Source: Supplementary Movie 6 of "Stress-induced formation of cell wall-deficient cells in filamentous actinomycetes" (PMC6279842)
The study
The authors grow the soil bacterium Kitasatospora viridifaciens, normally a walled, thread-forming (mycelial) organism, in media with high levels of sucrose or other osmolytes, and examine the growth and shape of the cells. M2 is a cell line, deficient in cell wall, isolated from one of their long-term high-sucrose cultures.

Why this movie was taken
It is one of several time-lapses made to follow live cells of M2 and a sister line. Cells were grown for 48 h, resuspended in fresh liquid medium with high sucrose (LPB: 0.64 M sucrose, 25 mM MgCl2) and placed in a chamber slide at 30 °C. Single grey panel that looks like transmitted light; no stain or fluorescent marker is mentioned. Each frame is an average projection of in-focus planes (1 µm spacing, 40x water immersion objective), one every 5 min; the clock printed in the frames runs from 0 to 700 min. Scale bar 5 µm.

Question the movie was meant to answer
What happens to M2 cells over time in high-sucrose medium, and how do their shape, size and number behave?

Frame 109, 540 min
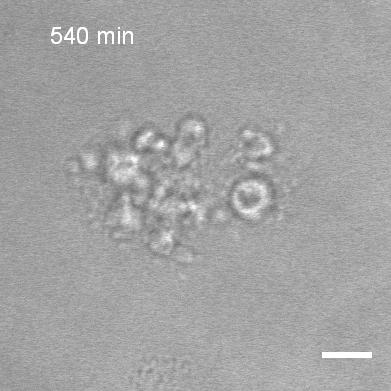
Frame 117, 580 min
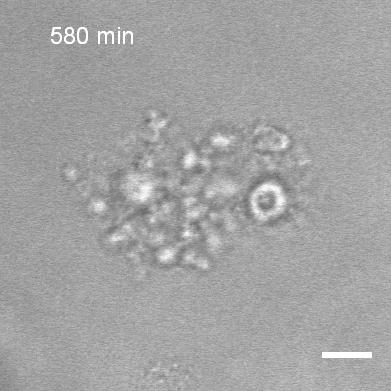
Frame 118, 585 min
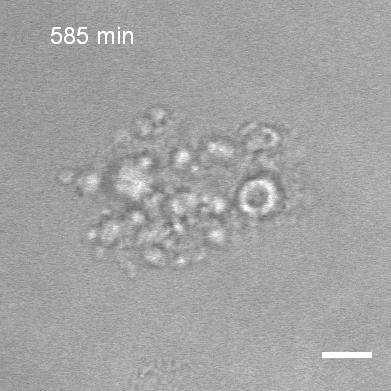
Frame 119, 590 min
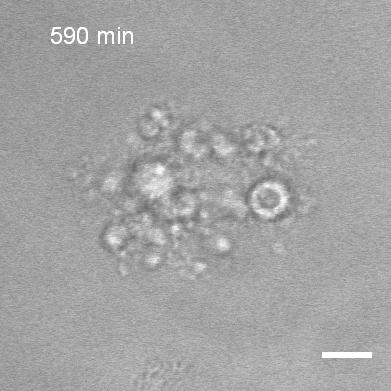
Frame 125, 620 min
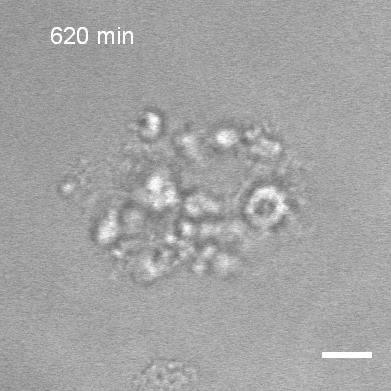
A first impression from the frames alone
The largest interior body travels steadily toward the large daughter. Seen: the broad body stays near the parent's original place until about 500 min. By my rough reading of the sheets it lies about 15 µm from the large daughter at 500 min, 13 µm at 540-580, 11 µm at 620, 8-9 µm at 655-680 and about 6 µm at 700 min. The daughter hardly moves along this axis, and the static granular cluster at the field edge excludes whole-field drift. The notes report one 2 µm step (585-590 min) but not the persistent trend. Inference: such one-way movement of about 10 µm in 200 min does not look like random jostling. Possible causes are a shortening membrane tether, elastic material between the cells, crowding by progeny behind the body, or slow flow. Caveat: the body lobes repeatedly, and its identity is least secure at 685-690 min.

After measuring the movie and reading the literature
Old parent cell slides inward through its brood
In one cluster, the granular remnant of the original wall-less cell stayed put for hours and then slid about 7 µm through its own offspring, which brought it nearer to the largest daughter, but whether anything pulls or pushes it is untested.

The cause of this movement is untested: there is no stain, no 3D and no perturbation, and the tether test was indecisive. The movement itself, in one cell in one movie, is real.

Movie 6 follows a wall-less M2 cell as it breaks up into a cluster. After registration on the stationary cluster at the edge, a large granular body at the old parent's site forms one continuous kymograph trace. It moved at 0.08 µm/h over frames 61-97, began to move at 490 min, and then slid at about 2.3-2.5 µm/h. Its two edges and centre moved equally fast, so it translated and did not merely grow on one side. The daughter moved only 0.4 µm/h, slightly away; the fitted separation fell from 15.4 to 8.8 µm by frame 138. Random headings with equal steps seldom give such a net path (p 0.0006-0.02).

Two parts of the claim fail. The approach is not steady: it starts slowly and stalls at 8-10 µm after frame 132. The final '6 µm' rests on a different-looking granular body that appears near frame 139 and cannot be securely linked.

Nothing shows that the daughter is the target. 'Toward the daughter' and 'into the cluster' are the same heading here. The daughter itself had earlier moved away at 2.5 µm/h. In Movie 5 the central parent also stayed put and then moved at about 2 µm/h, without nearing its ring-like neighbour. Thus late translation occurs in both clusters examined, approach in one. Movie 7 forms no cluster.

Among five small neighbours tracked, three crept right at 1-1.5 µm/h and two hardly moved, so uniform flow is unlikely but some shared motion is possible. Small cells appear on the body's outer side as it starts, which favours passive rearrangement; yet texture remained denser ahead than behind until about frame 130, which speaks against simple pushing. A line score between the bodies overlaps that of a known filament, but vesicles alone could produce it, and no continuous line is seen by eye. A tether is neither shown nor excluded. I put passive rearrangement at about 50% and elastic linkage at 25%.

The paper reports blebbing only; Fig. 6e ends at 195 min. The nearest paper opened shows Listeria L-form tubes that shorten after flow drops. What remains new is one measured, late, one-way translation of a parent body: modest, and of unknown cause.

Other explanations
1. Elastic membrane link or shared material drawing body and daughter together, about 25%. For: one-way closure with the daughter nearly still; elastic tubes exist in Listeria L-forms; a thin filament leaves the daughter's far side at frame 93. Test: best-line score between the bodies 6.2-11.7 at frames 103-136, overlapping the known filament (8.7) and above one empty control (2.8), but vesicles alone can give such scores. By eye no continuous line in the strips. So a tether is neither shown nor excluded. Against: daughter not drawn back; closure stops at 8-9 µm.
2. Slow flow or cluster drift, about 13%. For: lower-left 1.0, upper-left 1.5 and top-mid 1.1 µm/h rightward (3 of 5 small neighbours tracked). Against: the other 2 of 5 (left-edge 0.1, above the daughter 0.2) and the daughter (0.4) barely moved; edge cluster fixed. Left-edge and upper-left tracks are weak.
3. Shape change or identity swap, about 10% overall: one-sided growth is ruled against for frames 97-132 by equal edge speeds; a swap is likely after frame 138.
4. Active motility or attraction, about 2%: no evidence for it, not directly tested.
Stage drift alone is excluded by registration.

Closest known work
PMC5123018 (opened by keyword), the nearest: Listeria L-forms stay linked by elastic membrane tubes that stretch under flow and shorten when flow drops. Same: wall-less cells with links that could pull. Differs: imposed flow, another genus, no spontaneous late movement of the parent in the passages read. PMC10963365 (opened by keyword): Gram-positive protoplasts with daughters on membrane tethers and entangled webs; no parent travelling through its brood in the passages read. PMC9500057 (opened by keyword): K. viridifaciens L-forms, DNA uptake; no displacement in the passages read. PMC3368840 and PMC8692008: seen in search only. What is left as new: the measured late onset and 7 µm one-way translation of one parent body; searches 20-22, 26-28 and 31 found no report of it.

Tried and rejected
Line-score tether test: not discriminating amid vesicles, and its fraction-positive measure was no better for the filament (0.90) than for empty field (0.94). Automatic spot linking: about 85 spots per frame, mostly noise; not used. Block-matching flow: weak peaks except for body and daughter; not trusted. Colony area and centroid: failed before frame 117 when the clock was included. Movie 5 track jumps about 2 µm at frames 88-92, so it was checked by eye. First edge-cluster centroid: too noisy, replaced by envelope correlation. Texture behind v ahead: supports timing but speaks against simple pushing.

